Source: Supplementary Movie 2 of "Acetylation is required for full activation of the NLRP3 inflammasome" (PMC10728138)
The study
NLRP3 is a sensor protein of innate immunity that, together with the adapter ASC and caspase-1, builds a complex called the inflammasome. The authors ask whether chemical modification of NLRP3, in particular at lysine 24, matters for its behaviour after an activating stimulus. They use mouse macrophages, mutant mice and transfected cell lines.

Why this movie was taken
It is the wild-type NLRP3 condition in a set of three live-imaging movies; the others show GFP alone and NLRP3 with lysine 24 changed to arginine (K24R). COS-7 cells were transfected with wild-type NLRP3 fused to GFP (green; reports where the NLRP3 protein is), then given nigericin (10 μM), a pore-forming toxin used as the activating stimulus. Imaging started immediately after nigericin was added. Single panel, widefield-type live microscope (ZEISS Axio Observer 7), one image every 5 min for 2 h; the clock printed in the frames runs from 0 to 120 min. Field about 150 x 140 µm; scale bar 20 µm. No other structure is labelled.

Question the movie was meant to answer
Does the distribution of wild-type NLRP3-GFP within the cells change after nigericin, and if so how, where and when?

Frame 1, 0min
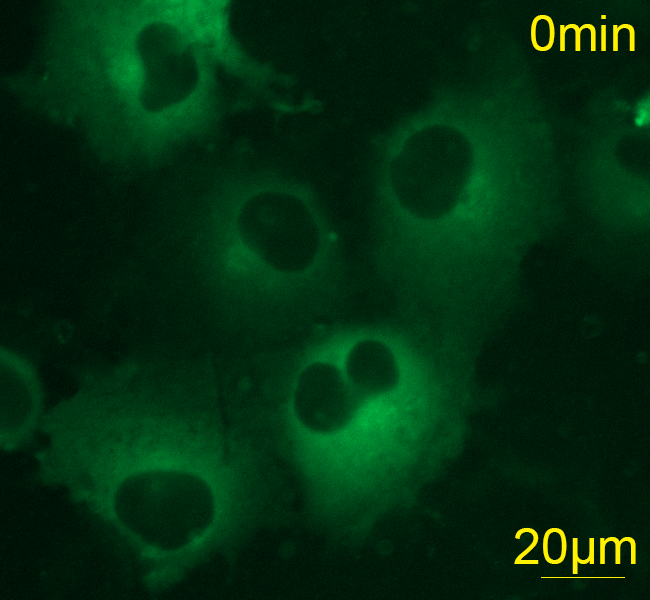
These COS-7 cells, a fibroblast-like kidney line, are making NLRP3-GFP from a transfected gene, and the fusion protein is still spread through the cytoplasm, the expected resting pattern. In macrophages, NLRP3 is held inactive until a stimulus disturbs ion balance and organelles; it then oligomerises and nucleates ASC, which recruits caspase-1. COS-7 cells are generally thought to lack that downstream machinery, so the movie mainly tests NLRP3's own relocation rather than inflammasome output. Nigericin, in chemical terms a K⁺/H⁺ exchanger, lets potassium leave the cell and disturbs organelle pH. Other work links such stress to NLRP3 gathering on Golgi-derived, endosomal or mitochondrial membranes and at the centrosome.

At 0 min, NLRP3-GFP forms a smooth haze that thins toward the cell edges and is largely excluded from nuclei, including the paired nuclei of the brightest central cell. Expression differs between cells. The stronger signal beside several nuclei may be a Golgi- or ER-associated pool, but widefield light from the thickest part of the cell would look similar. One faint spot lies beside a nucleus, and a bright clump sits in a cell at the field edge; both precede any visible response and may be overexpression aggregates. The question is whether new clusters form.

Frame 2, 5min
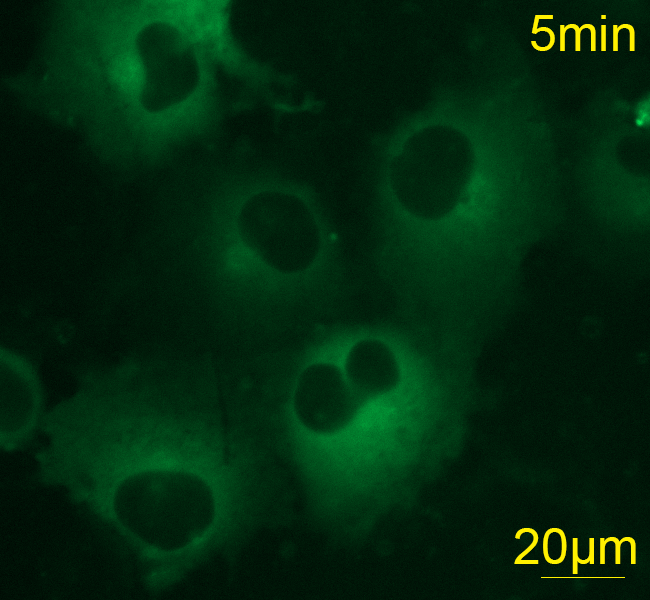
NLRP3 has not visibly relocated in the first 5 min of nigericin: the fusion protein remains a smooth cytoplasmic haze outside the nuclei, with the same stronger pools beside them, and no new clusters have formed. All cells and the cell-free background dim slightly together, by roughly a tenth in the cells, while the balance between pool and haze stays the same. That points to a field-wide change in imaging rather than any movement or loss of protein. The spot beside one nucleus and the clump at the field edge persist in place, so neither marks a response to the toxin.

In other cells, nigericin starts to lower potassium and disturb organelle pH within minutes. If that is already under way here, which this movie cannot show, NLRP3 assembly lags behind it, probably because membranes must first be remodelled or the protein must change shape before it can cluster. The cells also keep their outlines and nuclear shapes, with no obvious swelling or rounding.

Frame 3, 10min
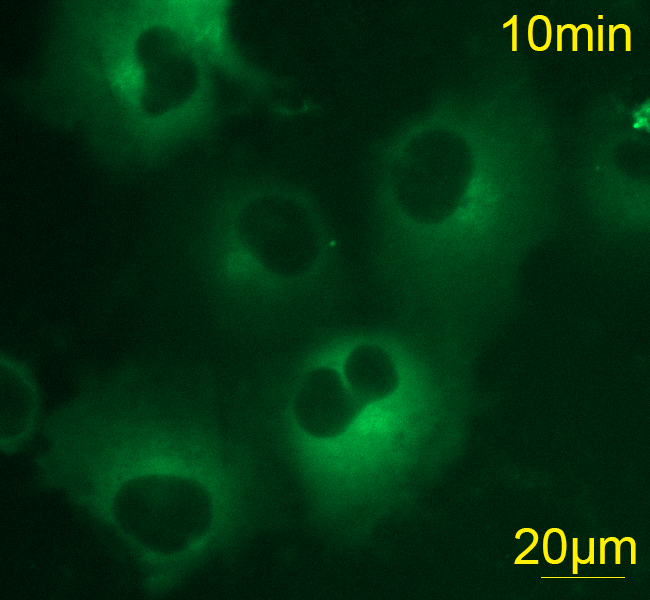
NLRP3 is still mostly dispersed in the cytoplasm, but the pools beside the nuclei now stand out slightly more in several cells, most clearly in the hollow next to the paired nuclei of the binucleate cell. This could be the first NLRP3 gathering on perinuclear membranes, where Golgi and recycling endosomes usually lie. However, thin cell margins blurred at the same time, so focus has probably moved up into the thicker perinuclear cytoplasm, which would give the same contrast. The pools remain diffuse, with no discrete clusters.

Every cell has regained the brightness it lost at 5 min, and the cell-free background has risen with them, so that dip was an imaging fluctuation rather than bleaching or loss of NLRP3. The pre-existing spot and edge clump look sharper, and a tiny point is now visible in the edge cell, too faint and isolated to count as a response. Nuclei still exclude the protein and keep their shapes, so there is no sign of gross cell damage.

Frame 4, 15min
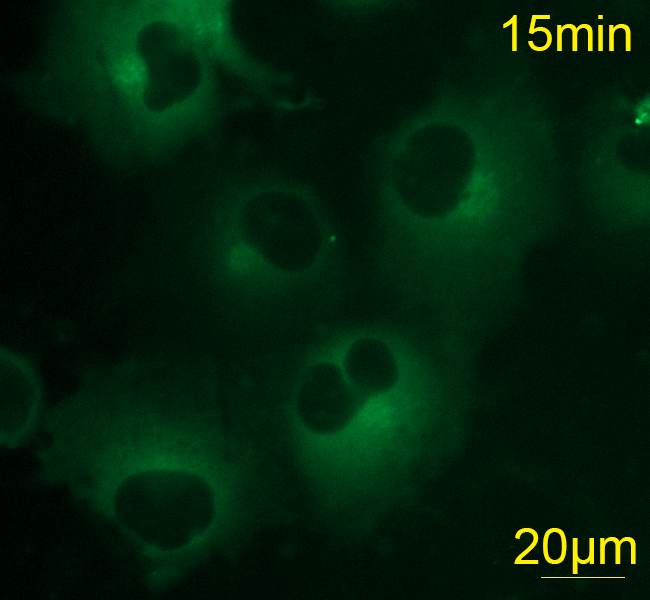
NLRP3 now looks more like a perinuclear, membrane-associated pool set against the dispersed protein, although it has not formed discrete clusters. In three cells the patch beside the nucleus is better defined: compact in the dim central cell, lodged in the nuclear indentation of the upper cell, and faintly streaked in the cell to the right, as stacked or tubular membranes would look. The pools are also where the Golgi usually sits, but without a Golgi marker that identity is a guess.

The thin cell margins have sharpened again, so focus has probably moved back down. The pools persist anyway, which weakens my earlier suggestion that upward focus created them. Sharper focus could still be revealing a pre-existing pool rather than new recruitment.

The binucleate cell stands apart: it loses more than a quarter of its signal in 5 min, cytoplasm and pool alike, whereas the upper cell and the cell to the right lose only about a tenth. Its protein has not simply moved to the pool, which dims too. Focus may contribute, but acid quenching of GFP or escape of soluble protein could also cause a cell-specific fall; the movie cannot choose. The old spot and edge clump remain, and nuclei still exclude NLRP3.

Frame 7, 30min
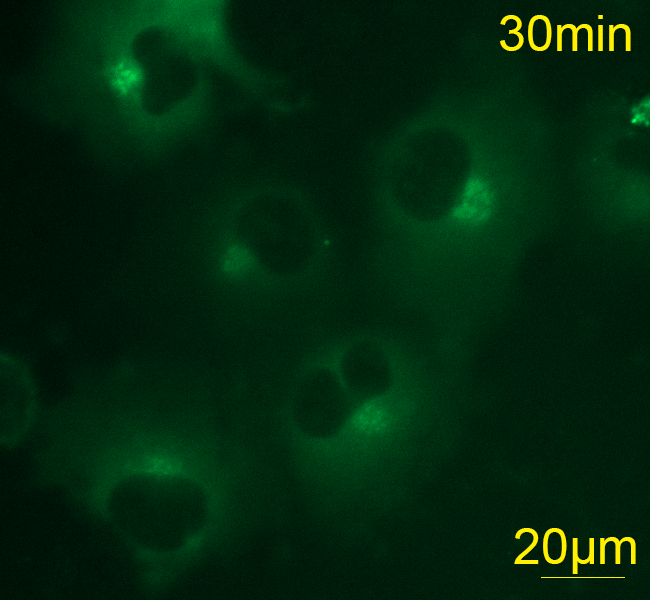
NLRP3 is now concentrating on one compact, perinuclear site per cell, the first convincing redistribution after nigericin. The upper cell and the cell to the right lead at 20 min. By 25 min the binucleate cell and the lower cell, which had only a diffuse band beside its nucleus, show patches too. By 30 min the patches are granular. In the upper cell, the cell to the right and the lower cell they have gained brightness as the surrounding haze faded, which fits dispersed protein being drawn onto membrane. Nuclear edges have blurred, so an upward focus shift probably exaggerates the contrast, but the growing granularity makes focus alone, or simply a pre-existing pool coming into view, less likely than I suggested at 15 min.

The binucleate cell follows a different course. Its haze falls again by 20 min, to about half its 10 min level, before its patch gains anything, so most of that loss is not transfer to the patch; leakage or acid quenching of GFP remain possible.

The single juxtanuclear site suggests Golgi or nearby recycling membranes around the centrosome. In other work, NLRP3's basic region binds the lipid PI4P on Golgi-derived or endosomal membranes (PMC9402428, PMC9810532); that may be the anchor here. The granules have not scattered or merged into one large speck, and the old spot has not grown.

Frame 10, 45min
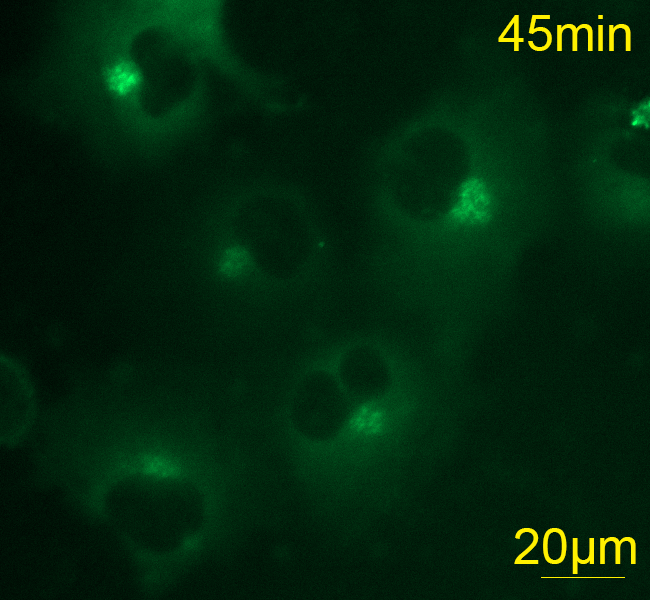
NLRP3 keeps loading onto the same perinuclear site in each cell, without spreading to new ones. The patches become brighter and more sharply textured against a nearly steady haze. The upper, right and lower cells gain most, and the binucleate and dim central cells gain less. At 35 min focus dropped to crisp nuclear edges, yet the brightest patches stayed bright, which strengthens the case for real recruitment.

In the cell to the right, NLRP3 now outlines short strands and granules with dark gaps, as protein coating a folded or vesiculated membrane would. A free cytoplasmic protein can diffuse across a cell within about a minute, so this slow build-up is probably limited by changing membranes or by stable NLRP3 binding and assembly. In HeLaM cells, nigericin leaves a larger share of Golgi-associated NLRP3 immobile (PMC11392533), which favours slower release as one contributor. Nigericin could acidify the cytosol and dim GFP, but that alone would not enrich one site.

In other work nigericin disperses trans-Golgi markers (PMC9402428), although several Golgi proteins keep their place (PMC9810532); here the patches remain compact. The old spot still has not grown.

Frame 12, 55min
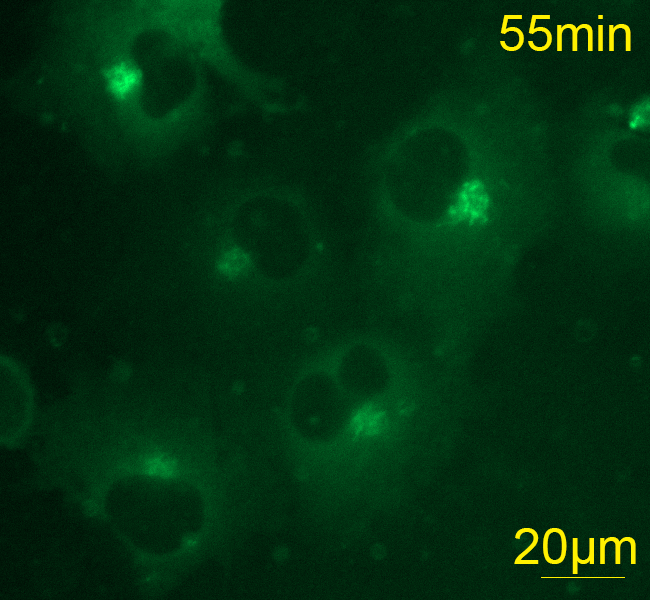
NLRP3 is holding at its single perinuclear site in each cell, and the membrane beneath it may be reorganising. In the cell to the right, the fine strands and granules have become coarser, brighter cords around dark gaps, and one thin strand now runs along the nuclear edge. NLRP3 coating Golgi-like ribbons or tubules that are swelling or joining would look like this, as would growing NLRP3 assemblies on unchanged membrane. Sharper focus contributes, since nuclear outlines became crisper too.

The other patches change little, and much NLRP3 stays dispersed without further clear dimming, so net recruitment may have paused. The patches neither scatter nor condense into a speck, and the old spot has not grown.

The rings and blobs that sharpen at 50 min, over cells and cell-free areas alike, include ones faintly present since 0 min. Most are therefore probably debris or surface bodies coming into focus, not vesicles newly released in response to nigericin. The small body beside the binucleate cell's patch sharpens with them, so I cannot call it an NLRP3-bearing vesicle.

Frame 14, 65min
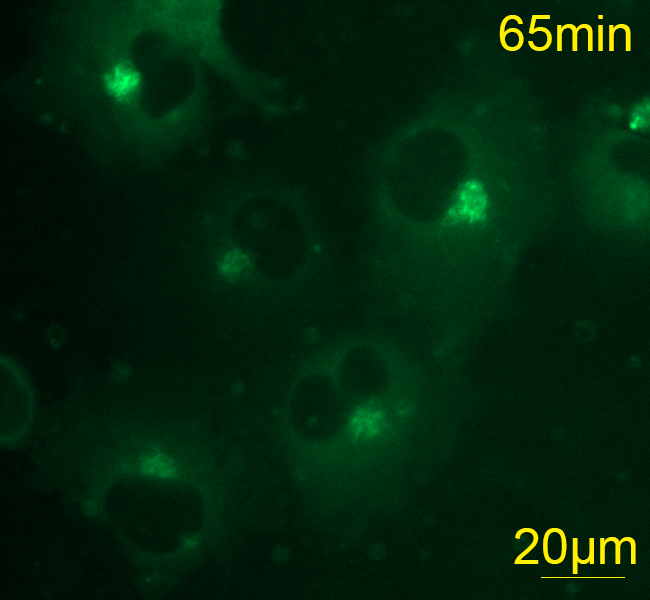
NLRP3 stays on its one perinuclear site per cell: between 55 and 65 min no patch scatters, collapses into a speck or gains a second site. Loading is slow but has not stopped. With the cell-free background allowed for, all five well-seen patches stand out more strongly from their haze at 65 min than at 55 min, two frames of similar sharpness. Part of this is a fading haze, so the extra protein bound is modest, but a full plateau is not supported. Binding still seems to outpace release.

In the cell to the right, the cords pack into a denser wedge against the nucleus, with smaller dark gaps, while the thin strand along the nuclear edge persists. Membranes may be drawing together or NLRP3 filling in between them, though softer focus at 60 min makes the fine structure uncertain. This weakens the idea of progressive swelling raised at 55 min. Short streaks persist in the upper and binucleate cells, still fitting Golgi-like membrane.

The edge cell's clump is textured but was already bright at 0 min, and a faint textured pool lies on the other side of that cell's nucleus. The clump's identity therefore remains open: pre-existing aggregate or a site occupied early. The old spot still has not grown.

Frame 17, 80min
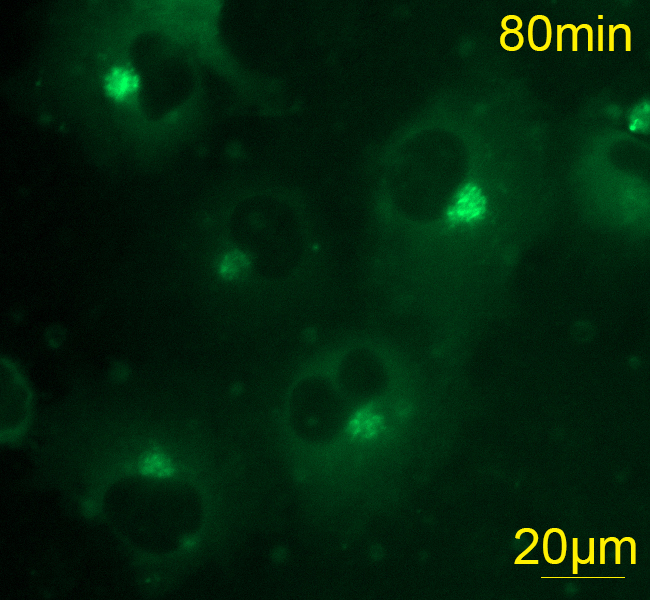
NLRP3 stays at its one perinuclear site per cell, but its arrangement there is still changing. In the cell to the right, the patch becomes denser, its dark gaps narrow and its area shrinks slightly, to a little under 50 µm². Its overall wedge shape hardly alters, and a faint strand along the nuclear edge is still visible at 70 min, so it does not clearly round up or lose its tail. In the binucleate and lower cells, streaks give way to closely packed granules.

Golgi-like ribbons may be breaking into vesicles that stay clustered, or being drawn together. In other work, microtubule-dependent transport gathers NLRP3 near the centrosome (PMC5493753), but neither is labelled here. Growing NLRP3 assemblies could also fill the gaps without membrane movement. Softer focus around some nuclei may exaggerate the loss of strands, and the two brightest patches now reach the display limit, which itself hides gaps.

Patches brighten at 75 min but partly fall back by 80 min. The lower cell still ends with a stronger patch relative to its haze than at 65 min, so some recruitment probably continues there; elsewhere it is uncertain. No patch has scattered or become a single speck, and the old spot is unchanged.

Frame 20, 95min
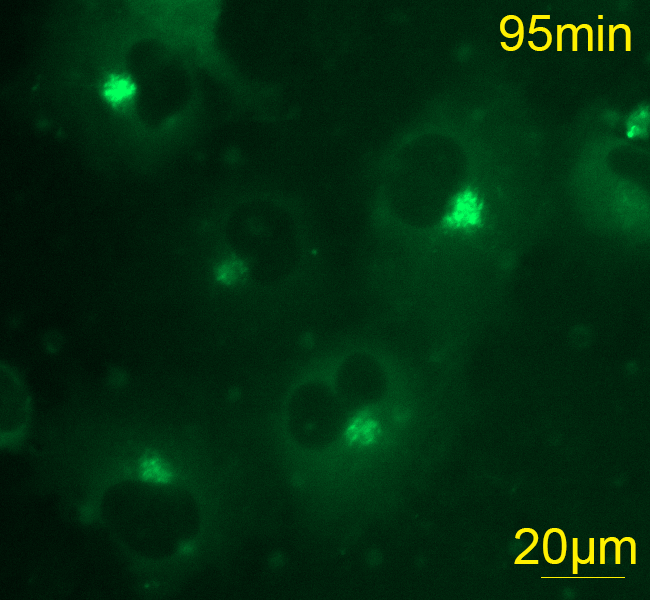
NLRP3 remains anchored at one perinuclear site per well-seen cell, with no dispersal or collapse into a single speck, and it is still accumulating in some of them. With the lifted cell-free background allowed for, the haze is no brighter at 95 min than at 80 min, while the patches of the binucleate and lower cells stand out clearly more from it. These two patches are not saturated, so the rise is the best evidence here for continuing recruitment. The upper cell and the cell to the right carry the densest patches and brighten to 90 min before easing, but parts of them exceed the display range, so their true gain is hidden. The dim central cell's patch changes much less, which fits a near-balance of NLRP3 binding and release, or filled binding sites.

The patch in the cell to the right keeps its wedge shape with a ragged edge, while the binucleate cell's patch stays compact. Short streaks are visible again in the binucleate and lower cells, so the switch from strands to granules I described at 80 min was probably partly focus, which weakens the case for membranes breaking into vesicles. Nuclei still exclude NLRP3, with no obvious rupture of these cells.

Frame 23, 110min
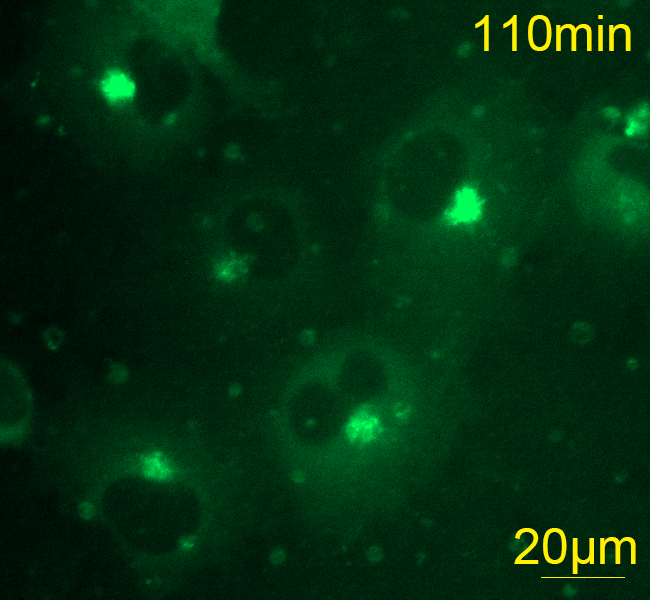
NLRP3 probably binds further at its perinuclear sites by 100 min. Patches in all the well-seen cells except the dim central one stand out more from their haze, with the lower and binucleate cells giving the safest evidence because their patches are less saturated. From 100 to 110 min patch and haze rise together, so no further enrichment can be claimed. In the upper cell and the cell to the right, much of the patch is at the display limit, which hides both further gain and the dark gaps that could show whether the membrane is packing together. The apparent lag of weaker cells is partly for the same reason, though the dim central patch does stay weak and ragged. Expression level or membrane state could explain the differences.

In the edge cell, the faint pool on the side of the nucleus away from the old clump now holds bright granules by 110 min. This may be the cell's own late-loading Golgi-like site, although sharper focus helps reveal it.

At 110 min, rings and blobs sharpen across cells and cell-free areas while the old spot blurs, so focus moved. The ring beside the binucleate cell's patch sharpens with them and is not evidence of NLRP3 leaving on vesicles. No patch disperses or collapses into one speck.

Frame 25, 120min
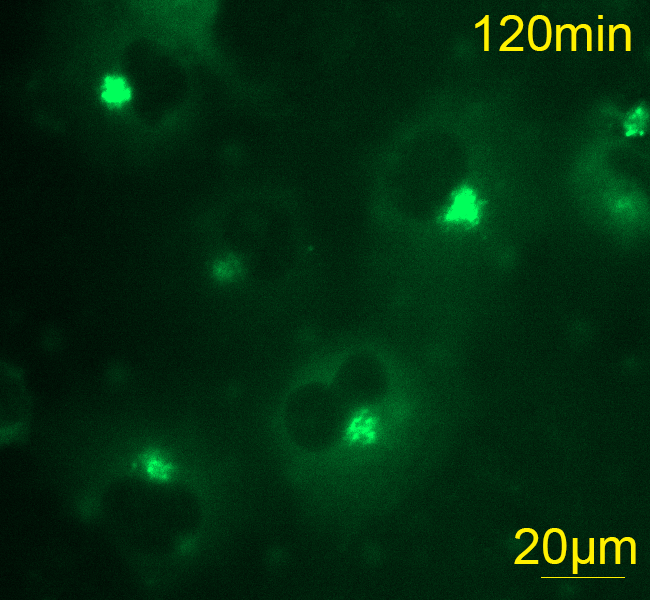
NLRP3 ends the two hours held at one perinuclear site in each of the five well-seen cells, not dispersed and not condensed into a single speck. Loading has probably not ended everywhere: by 115 min the binucleate and lower cells' patches stand out more from their haze than at 110 min, and at 120 min they still do. In the edge cell, the pool on the side of the nucleus away from the old clump becomes a bright, compact spot, so that cell may hold two occupied sites, or one site and an older aggregate.

At 120 min the focal plane shifts, so the rings and blobs fade while the old spot sharpens. In that plane, the binucleate cell's patch resolves into short rods and granules with dark gaps, and the edge clump into bright puncta. NLRP3 therefore still occupies many closely packed elements, probably clustered Golgi-derived or endosomal membranes, or separate assemblies on them. This weakens the idea that the gaps were filling in, at least in the binucleate cell; the two brightest patches remain too saturated to tell.

The dim central cell's patch only blurs, so it gives no evidence of release. Considerable NLRP3 stays dispersed, notably in the binucleate cell, so recruitment is partial. The movie thus shows slow relocation, convincing from 20 to 30 min and then sustained; its specificity and dependence on lysine 24 need the GFP and K24R movies.

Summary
NLRP3 senses cell stress. In macrophages, disturbed ion balance and organelles lead it to oligomerise and recruit ASC and caspase-1. COS-7 cells are thought to lack that downstream machinery, so this movie follows NLRP3's own relocation.

At 0 min, NLRP3-GFP is mostly dispersed in the cytoplasm and excluded from nuclei, with faint pools beside some of them. It changes little by 10 min. By 15 min the pools are better defined, and from 20 to 30 min NLRP3 concentrates into a compact, granular patch beside the nucleus as the surrounding haze dims. The binucleate cell's haze roughly halves between 10 and 20 min before its patch gains, so that loss is not simply transfer. Loading continues to about 45 min, pauses near 55 min, then goes on slowly: the binucleate and lower cells' patches still gain on their haze late in the movie, while the dim central cell levels off from about 65 min. The two strongest patches reach the display limit from 70 to 75 min, hiding their later gain. The slow build-up suggests that membrane change, stable assembly or slower release sets the pace. The patches probably lie on Golgi-derived or endosomal membranes.

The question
Yes: wild-type NLRP3 changes distribution after nigericin, moving from a cytoplasmic haze to one main juxtanuclear patch in each of the five best-seen cells. The change is suggestive at 15 min, convincing by 20 to 30 min, obvious at 55 min and sustained at 120 min. Bright patches in sharply focused frames, such as 35 min, argue against focus as the sole cause.

The movie answers how, where and when clearly at the cell level, but only partly overall. It does not identify the membrane, separate recruitment from oligomerisation or show inflammasome activity. With no untreated cells, it cannot prove nigericin is the cause. In the companion movies, GFP alone stays diffuse and forms no patch, so the relocation belongs to NLRP3 rather than the tag. K24R stays largely dispersed, with weaker and more scattered granules beside some nuclei, clear only after about an hour. This suggests lysine 24 speeds or strengthens recruitment, but few cells are shown and their expression differs.

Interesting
First, NLRP3 patches form where faint pools already lay in the upper, right, dim central and binucleate cells (0 and 15 min against 55 min). Resting NLRP3 may already mark its future platform. GFP-NLRP3 is likewise enriched on the Golgi before nigericin in HeLaM cells, and less of it exchanges afterwards (PMC11392533). I am fairly sure of the position, less sure the early pool is membrane-bound. Golgi, endosome and centrosome markers imaged before and after nigericin would test this, as would photobleaching.

Second, the binucleate cell makes one patch, next to both nuclei, suggesting a shared Golgi or centrosomal centre rather than one site per nucleus. This is a single cell, so confidence is low. Counting patches and centrosomes in many binucleate cells, with nocodazole or dynein inhibition, would test it.

Third, patches stay compact and multi-element, without an obvious single speck or wide scattering (120 min, binucleate cell). NLRP3 may cluster without ASC yet not condense into a speck, as reported in other cells where a single large speck formed only when ASC was present (PMC9402428). I am moderately sure, since the brightest patches are saturated. Adding ASC and imaging at super-resolution with a trans-Golgi marker would test this.

